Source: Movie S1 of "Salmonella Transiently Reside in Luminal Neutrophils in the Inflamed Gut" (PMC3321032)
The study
The authors infect streptomycin-treated mice with S. Typhimurium and examine the neutrophils present in the lumen of the cecum and their relation to the bacteria.

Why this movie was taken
To film these neutrophils live in explanted tissue. LysM-gfp+/- mice, which express EGFP mainly in mature neutrophils (green), were infected with wild-type S. Typhimurium and sacrificed 24 h later (the main text says 20 h). The cecum was explanted, flushed and infected ex vivo with YFP-expressing avirulent S. Typhimurium lacking functional type III secretion systems 1 and 2. DAPI marks DNA (blue); FM 4-64 marks epithelial membranes (red). The display colour of the YFP bacteria is not stated for this movie. Single panel, confocal time-lapse in a 37°C chamber; 20 frames, printed clock 00:00:00 to 00:18:43 (roughly 1 min per frame if evenly spaced). Scale bar 10 µm.

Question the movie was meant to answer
What state are the GFP-positive cells in the cecum lumen in, and what, if anything, do they do over time?

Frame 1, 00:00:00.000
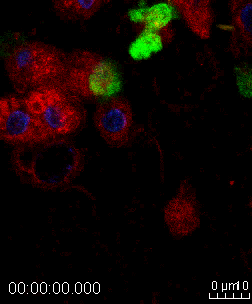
In Salmonella colitis, neutrophils leave the blood, cross the inflamed cecal epithelium and enter the lumen, where they meet bacteria and shed epithelial cells. Neutrophils are short-lived, so those in the lumen could be spent corpses or still-working cells able to crawl and phagocytose. The movie tests this by offering them fresh bacteria that lack both type III secretion systems and so cannot use those systems to invade or manipulate host cells.

At the start, the EGFP-positive cells, presumably neutrophils, look intact. They retain soluble EGFP, which a ruptured cell would lose, and show no clear DAPI-stained nucleus. The brightest EGFP forms a lobed, drawn-out body, either one polarised cell or two in contact, while a rounder cell about 8 µm across lies against epithelial cells. By contrast, several neighbouring epithelial cells have DAPI-stained nuclei and FM 4-64 throughout the cytoplasm, so their membranes are probably compromised. They look rounded and loosely attached, as if being shed, and one has a large empty cavity with DNA signal only at its rim. A slender rod about 4 µm long, more than 10 µm from the lobed body, is probably one of the added YFP bacteria: its signal differs from FM 4-64 alone and matches the isolated bright rods in the companion movie. Shape alone cannot show motility or uptake; that needs the following frames.

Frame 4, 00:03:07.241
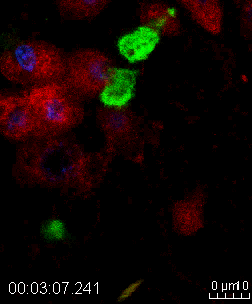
The neutrophils are alive and actively remodelling, which argues against spent corpses. The upper one pushes out a blunt lobe within the first minute, then gathers most of its cytoplasm into a broad body a few micrometres further on, while its rear thins into a tail tipped by a small EGFP-bright knob. That resembles a uropod being dragged and retracted, probably by actin-driven protrusion at the front and myosin contraction at the rear. The form now favours one polarised cell over two.

Beside the epithelial cells, the rounder neutrophil spreads and dims before a bright, angular EGFP-positive cell occupies nearly the same site; it may be the same cell or another entering the focal plane. Another EGFP-positive cell appears below. Focus is shifting, but epithelial cells barely move sideways, so drift cannot explain the upper cell's reshaping.

Both bright neutrophils retain EGFP and still show no clear DAPI nucleus. Bacteria with a YFP-like signal, one compact at 01:02 and one drawn out at 03:07, appear only in single frames and stay more than 10 µm from any neutrophil, so they are probably swimming past. The upper neutrophil's small EGFP-poor void could be a vacuole, but no bacterial uptake is visible.

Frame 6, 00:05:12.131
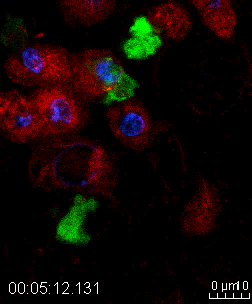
Three neutrophils are now changing shape on a one-minute timescale, so the activity is not peculiar to one cell. The upper one loses its tail by 04:09, then pushes out a new blunt lobe from a different part of its edge. This suggests its actin-driven front is switching sites rather than driving steady travel. The lower neutrophil comes fully into focus with pointed edges, then elongates into a forked lobe reaching toward the epithelial cell with the large cavity.

The middle neutrophil briefly extends a knobbed process and withdraws it, while its body flattens against an epithelial cell. Its EGFP now reaches around that cell's DAPI-stained nucleus, probably because it is creeping over or under the cell; engulfment is possible but unproven. Its dimming probably reflects thinning or focus, since its edges retain EGFP.

Epithelial nuclei sharpen as focus shifts, so this is not evidence of new dye entry. The upper neutrophil's void is no longer evident, leaving the vacuole reading unsupported.

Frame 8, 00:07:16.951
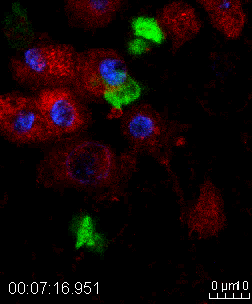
The neutrophils keep reshaping, but largely in place. The lower one withdraws its forked lobe from beside the epithelial cell, splays into a V with a pointed extension on the far side by 06:14, then contracts to a compact, angular body. Its dim fringe suggests that part now lies outside the focal plane, so its smaller outline need not mean lost volume. Such quick reversals probably reflect competing actin-driven protrusions, without one stable front.

The upper neutrophil narrows and splits visually into a bright body and a dimmer lobe, probably still joined out of plane. The middle one becomes rounder and less overlapped with the epithelial nucleus, which favours creeping contact over progressive engulfment. FM 4-64-positive material touches its edge, but no uptake is visible.

Epithelial cells all shift the same way but unequally: about 1 µm or less in the attached cluster, 2-3 µm for the loose round cell and the cell with the large cavity. The loose cells are therefore probably being carried through the lumen, beyond any shared drift, so small neutrophil displacements could be passive too. DNA specks now appear inside the large "empty" cavity as focus changes; it is more likely a swollen nucleus with chromatin at its rim.

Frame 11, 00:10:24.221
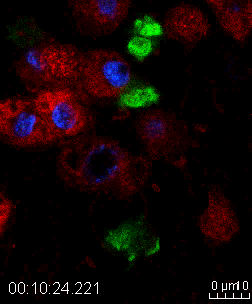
The lower neutrophil now spreads and shifts its mass, the clearest sign so far of crawling. At 08:19 it extends a dim sheet with a bright knob away from its main body. By 09:21 two bright lobes flank that sheet, and by 10:24 the rear lobe has merged into a broad body about 14 µm wide with a curved, EGFP-rich leading edge. Its centre moves roughly 11 µm, while nearby epithelial cells shift about 3 µm the same way, so drift explains only part of this. Actin-driven extension followed by rear contraction is likely, though a second cell entering focus is possible.

The middle neutrophil flattens and slides clear of the epithelial nucleus, which remains intact, supporting creeping contact over engulfment. The upper "cell" is now two comparably bright, rounded bodies with a dark seam, so two touching neutrophils again look plausible.

FM 4-64 outlines a rod about 3.5 µm long a few micrometres from the lower neutrophil. It has stayed near this site since 07:16, moving only about as far as the nearby epithelial cells, so it is probably a non-swimming bacterium. It lacks the YFP-like signal of the earlier rods, so it is probably not one of the added strain. No uptake is visible.

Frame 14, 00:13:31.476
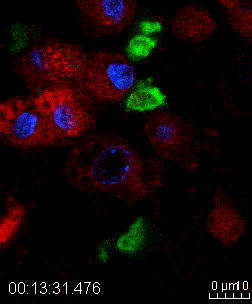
The lower neutrophil stays highly active but reverses course: it explores back and forth and has almost no net displacement over this interval. At 11:26 it masses behind a blunt, EGFP-bright lobe while a dim process tapers back toward the cavity-bearing epithelial cell. By 12:29 it is a broad, cleft body about 7 µm to the other side, and by 13:31 a narrower wedge has shifted back. So large a jump in one minute could also be two neighbouring cells alternating in the focal plane. A small EGFP-positive piece beside it may be joined out of plane, a shed fragment or another cell.

The middle neutrophil thickens and develops a ruffled edge, probably through local actin assembly. FM 4-64 specks persist within its EGFP outline from 11:26, several-fold brighter than the rest of the cell, consistent with endocytosed membrane or swallowed material, though overlap remains possible.

The upper bodies keep their seam. Both bright neutrophil groups still exclude DAPI. The FM 4-64-positive rod stays nearly still until 12:29, so it is probably stuck, not swimming.

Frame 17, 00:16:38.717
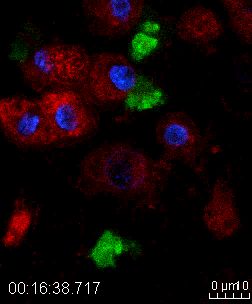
The lower neutrophil probably moves through the depth of the lumen as well as sideways. At 14:33 it appears as dim, patchy EGFP with a detached-looking bright knob. By 15:36 a solid, bright body with a short tail is back, so loss of the cytoplasm by lysis is unlikely and the earlier small "piece" was probably an out-of-plane process. It ends about 5 µm from where it began, while the attached epithelial cluster shifts about 0.5 µm and the loose cells nearest it 2-3 µm the other way. Drift cannot explain its travel, provided it is the same cell.

The FM 4-64-positive rod, about 3.5 µm long and probably a bacterium without YFP, lies nearly still beside it at 14:33 and 15:36. By 16:38 the neutrophil's edge reaches that spot and the rod's outline is lost, but a short FM 4-64 remnant remains just outside the cell. Contact is likely; displacement, tilting or masking fits this better than complete uptake.

The middle neutrophil sends a dim, thin sheet back along the epithelial nucleus, again suggesting creeping contact. The paired upper bodies barely change.

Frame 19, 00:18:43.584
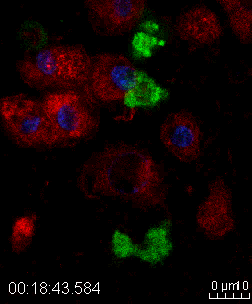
The lower neutrophil crawls again, apparently into the process it had already sent out. That dim extension pointed the way at 16:38. By 17:41 the cytoplasm has spread along it, and by 18:43 most of the cell lies in a forward lobe joined to a smaller rear lobe by a narrow bridge. Its centre moves about 8 µm, against roughly 1-2 µm for neighbouring epithelial cells. Actin-driven protrusion is probably outrunning rear contraction. As the cell withdraws, a short, dim FM 4-64 speck stays outside it, about 2 µm from where the rod lay. It may be the same rod, tilted or out of focus, left behind rather than swallowed.

The middle neutrophil spreads back over the edge of the epithelial nucleus. An EGFP-poor centre develops, which could be a vacuole, its own unstained nucleus or a thin region; FM 4-64 there is hardly above the rest of the cell, so it does not show swallowed membrane. One upper body sprouts a small knob by 18:43.

Even at the end, the bright neutrophils retain EGFP, show no clear DAPI-stained nucleus of their own and keep remodelling. Those filmed here are therefore living and motile, but phagocytosis is not established.

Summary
Neutrophils in the infected cecal lumen work among shed epithelial cells, probably reshaping by actin-driven protrusion and myosin-driven contraction. By 03:07 the upper neutrophils had pushed out lobes and thinned a tail. By 05:12 three neutrophil sites were active. The lower neutrophil kept extending and withdrawing, spreading at 10:24, reversing by 13:31, and ending as two bridged lobes at 18:43, although two cells alternating in focus could account for some of its jumps. The middle one crept on and off an epithelial cell whose nucleus stayed intact, which argues against engulfment.

Net travel is weak evidence of crawling. From 05:12 to 18:43 the lower neutrophil moved about 17 µm, but the adjacent swollen-nucleus cell moved about 12 µm the same way. Reversals and reshaping are better evidence of motility. The upper pair stayed nearly in place while neighbouring epithelial cells slid past. Bright neutrophils retained EGFP and showed no clear DAPI-stained nucleus, unlike many epithelial cells.

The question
Partly. The brightest EGFP-positive cells are viable and motile: they keep soluble EGFP, lack clear DAPI nuclei and remodel within minutes. The frames at 00:00, 03:07 and 05:12 show this for the upper cells, and 08:19 to 18:43 for the lower and middle ones. EGFP alone does not mask strong DAPI, which shows through where the middle neutrophil overlaps an epithelial nucleus.

Phagocytosis is not established. Probable YFP bacteria appear only briefly (00:00, 01:02, 03:07, 17:41), more than 10 µm from any neutrophil, and no distinct YFP-like body is seen inside one. The rod beside the lower neutrophil, followed from 07:16 to 15:36, carries FM 4-64 but no YFP-like signal, so it is probably not the added strain. Its outline was lost at 16:38 when the cell reached it, yet a short remnant stayed outside through 18:43, favouring displacement, tilting or masking over uptake. Few cells were filmed, and dim EGFP-positive cells could not be judged.

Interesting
The middle neutrophil carries an FM 4-64 speck inside its EGFP outline from 11:26 to 15:36, several-fold brighter than the rest of the cell. This could be endocytosed membrane, swallowed epithelial debris or overlap. FM 4-64-positive material touching its edge at 07:16-10:24, or something like it, is again visible beside it at 17:41-18:43, so that material was probably not swallowed whole. Confidence is low to moderate. Fast z-stacks and a pH-sensitive label on bacteria or epithelial membrane would separate these.

Epithelial cells moved the same way at graded speeds: about 4 µm for the attached cluster, but about 16 µm for the swollen-nucleus cell and a small round cell. The round cell ended about 13 µm farther from the cluster, while the swollen-nucleus cell mostly slid past it. They are poorly anchored. The shared direction, also followed by a cell far from neutrophils until 13:31, makes flow or tissue relaxation more likely than neutrophil pulling; tracer beads and neutrophil-depleted explants would test these.

One epithelial nucleus appears greatly swollen, about 8-11 µm across depending on focus, with DAPI-stained chromatin at its rim and little inside (05:12, 13:31, 18:43). This could reflect lytic death, though a vacuole remains possible. I am moderately confident that it is nuclear. Lamin staining, with explants lacking gasdermin D or MLKL, could test the identity and death pathway.

